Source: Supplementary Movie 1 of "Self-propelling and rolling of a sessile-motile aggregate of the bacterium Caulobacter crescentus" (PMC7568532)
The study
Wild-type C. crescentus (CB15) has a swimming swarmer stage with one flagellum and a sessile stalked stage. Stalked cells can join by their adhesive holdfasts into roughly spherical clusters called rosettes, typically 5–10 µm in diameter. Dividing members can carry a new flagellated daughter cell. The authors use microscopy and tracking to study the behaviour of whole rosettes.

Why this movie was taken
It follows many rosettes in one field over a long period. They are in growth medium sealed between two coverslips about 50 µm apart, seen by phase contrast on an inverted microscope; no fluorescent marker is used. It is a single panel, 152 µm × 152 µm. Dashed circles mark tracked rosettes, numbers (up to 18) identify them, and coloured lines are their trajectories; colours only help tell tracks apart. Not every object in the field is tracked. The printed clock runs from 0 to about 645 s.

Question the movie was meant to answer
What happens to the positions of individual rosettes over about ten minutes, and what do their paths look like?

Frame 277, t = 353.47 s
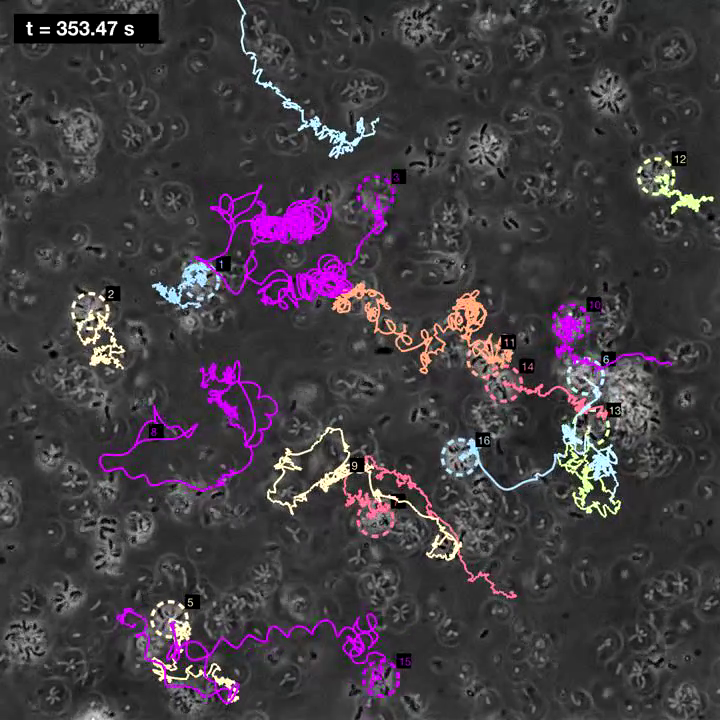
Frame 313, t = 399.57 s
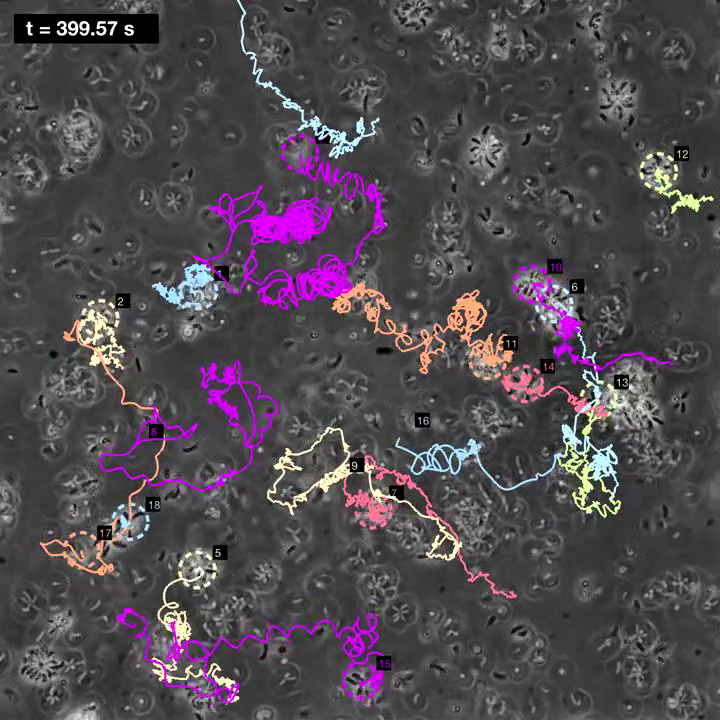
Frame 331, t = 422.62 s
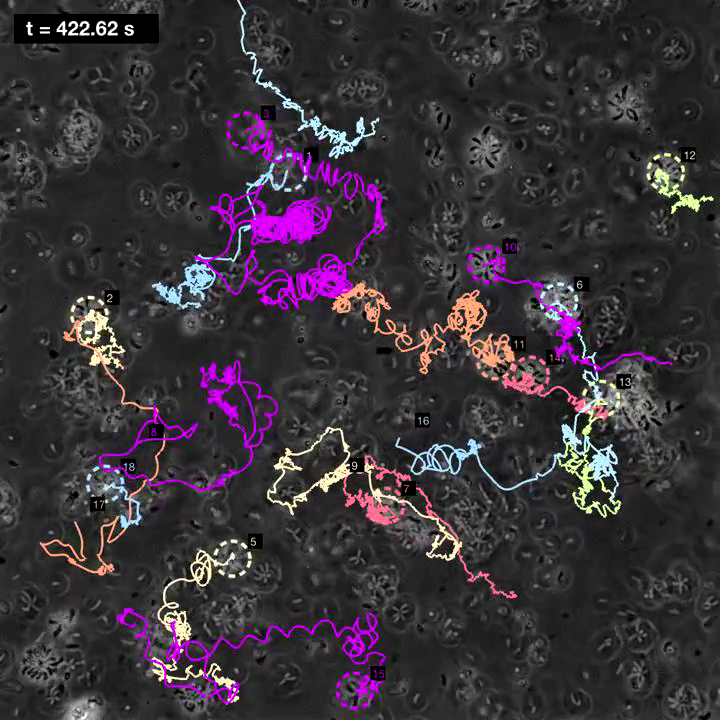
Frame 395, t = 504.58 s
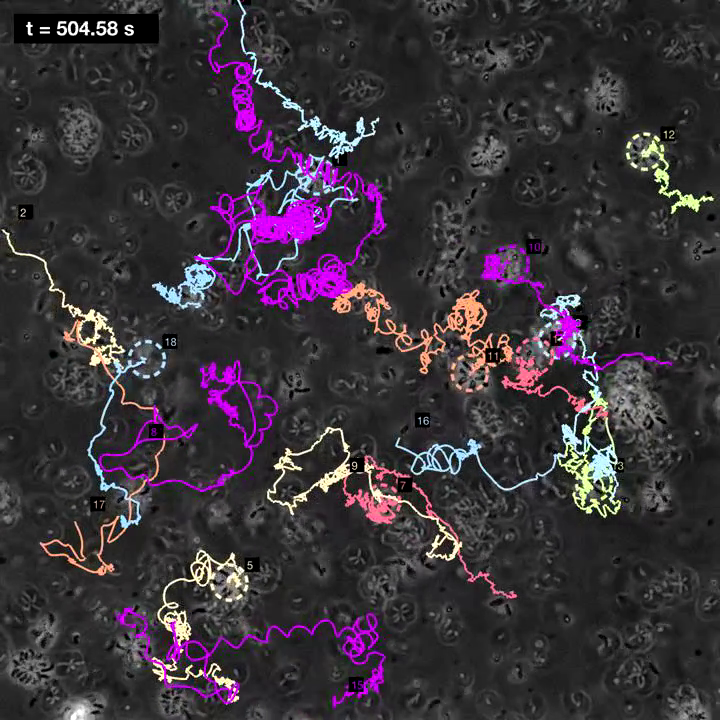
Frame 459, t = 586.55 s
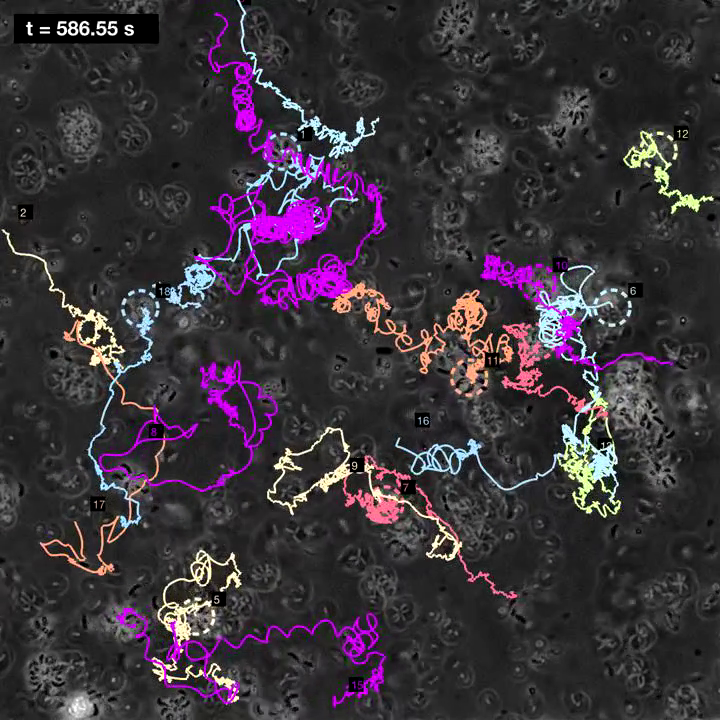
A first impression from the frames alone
Coils look tighter than one rim flagellum should be able to make. Seen: several rosettes trace loops only about 4 to 6 µm wide, smaller than or comparable to their own markers of about 8 µm. Established hydrodynamics: a single force on a sphere of radius R with lever arm a gives a turning radius of (4/3)R²/a, at least (4/3)R even when fully tangential. For an 8 µm rosette that means a loop about 10 to 11 µm wide, and wider still if the flagellum points nearly radially. Inference: tight coils need extra torque, for example two or more motors acting as a couple whose thrusts partly cancel while their turning moments add, flagella tilted by curved cell bodies, motor counter-torque or wall effects. This goes beyond the notes' general appeal to an off-centre push and suggests a way to infer several active motors from path shape.

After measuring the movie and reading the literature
Tight rosette coils cannot count motors
Four tracked clusters of Caulobacter cells swim in loops smaller than a simple one-propeller formula for open water allows, but one propeller close to glass could also make such loops, so loop size alone does not show how many motors are working.

Not tested first: the heights, hydrodynamic radii and motor numbers of the coiling rosettes are not available, so their cause is inferred.

What is seen is clear. All four rosettes examined, of eighteen numbered, trace coils or zigzags about 4-6 µm wide, three of them cleanly. Their bodies are roughly 3.5-4 µm in radius, with an edge blurred by the marker and rosette 3 unmeasured. One thrust at the rim of a solid sphere in open liquid should give loops of 9-11 µm. The first reader's observation holds.

The step to extra motors does not follow. Glass slows a sphere's sliding far more than its spinning about the vertical. With the paper's drag table and one flagellum included, the smallest loops for these radii are 6.5-8.0 µm at a gap of half a radius and 5.1-6.2 µm at about an eighth; an effective radius 0.8 of the outline lowers these to 4.4-5.5 and 3.4-4.3 µm. Radius is defined by a bounding circle, so such an overestimate is plausible but unmeasured. In both of the authors' one-flagellum simulations the final wall orbit is far below the bound. These orbits sit at contact, real rosettes do not settle into them, and the radial case first swims nearly straight.

Several measurements went against a simple wall account. A rosette about 20 µm from glass has speed over rotation of 2.1-3.95 µm, depending on smoothing, against a bound of 5.07; the near-wall one gives 2.7-3.9 against 5.33. My open-liquid model of one flagellum cannot reach the far value on a solid 3.8 µm sphere; it needs an effective radius of about 2.6-3.0 µm. That model also shows motor counter-torque to be weak for a Caulobacter-like flagellum, removing an explanation I first favoured. A second motor, a smaller effective body, or bias in the reconstruction remain open for that single far rosette. The zigzag of rosette 12 is not covered by the planar calculation.

I put one flagellum near glass on an open body at about 60%, and motor couples at about 15%. The paper estimates 3% for more than one active flagellum, from a model rather than a count.

The paper already plots the coils, shows another looping path, invokes the wall and models one flagellum. Helices from force plus torque are known for bacteria-driven beads, and force and torque have been read from choanoflagellate paths. What remains new is a modest comparison with the one-force bound, and a reason why path shape alone cannot count motors.

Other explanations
(a) Two or more motors acting as a couple: not excluded; about 15%. For: one solid-sphere motor in free space fails for Movie 4. Against: the paper's model puts more than one active flagellum at 3% and it reports no motor-scale fluctuation; neither is a direct count. Test needed: labelled flagella; cannot be run.
(b) Motor counter-torque as the main cause: about 5%. With an assumed T/F of 3 µm it can tighten a near-radial helix to r = 1.5 µm, but with pitch ~31 µm. A Caulobacter-like helix gives T/F only 0.56 µm, and no angle run at 10-110° gives r below 4.6 µm for solid spheres of R = 3-4 (exactly radial gives a straight line, r = 0). This went against my first draft, which leaned on it.
(c) Tracking an off-centre feature: about 5%; sampled markers cover the whole rosette, but not every frame was checked.
(d) Projection: narrows one axis, as in rosette 16's ellipses, but leaves a long axis of 5-6 µm.
(e) Reconstruction bias in Movies 3-4: rotation comes from 2D flow and an assumed depth spread; it could explain the far-wall excess but not Movie 1's loops. Remaining ~15%: mixtures, including deformable or irregular bodies and adhesion-assisted rolling.

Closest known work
Nearest: PMC7568532 (source, opened): same rosettes, same coils, wall explanation and one-flagellum model. Left as new: only the comparison of loop size and u/ω with the one-force bound.
PMC5604384 (opened, passages): bacteria-driven beads trace helices, modelled as force + motor torque + force-induced torque; E. coli on 2 µm beads.
PMC7616083 (opened, passages): choanoflagellate colonies, helix radius v_ω/ω0, residual force and torque read from paths; many flagella.
PMC9568603 (opened, passages): Caulobacter predivisional cells on a 1 µm bead, gyration and displacement from a flagellum, rotational force ~0.3 pN; no loop-radius bound.

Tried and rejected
Two marker trackers locked onto trails and were discarded. Automatic loop fitting worked only for rosette 3. Early simulation frames (1-100) change zoom, so their circle fits are not used. Rotation from coloured spheres captures only the part perpendicular to one body axis; u/ω depends on smoothing: Movie 4 2.1-3.95, Movie 3 2.7-3.9 µm. 2D path curvature radii were broad: quartiles 1.7/3.2/5.6 µm (Movie 4) and 2.1/3.4/8.2 (Movie 3), so some stretches exceed the bound. Counter-torque as a major contributor was dropped after a check. My models use assumed flagellum dimensions. The paper was opened alongside the first pixel checks, so the order was not blind.

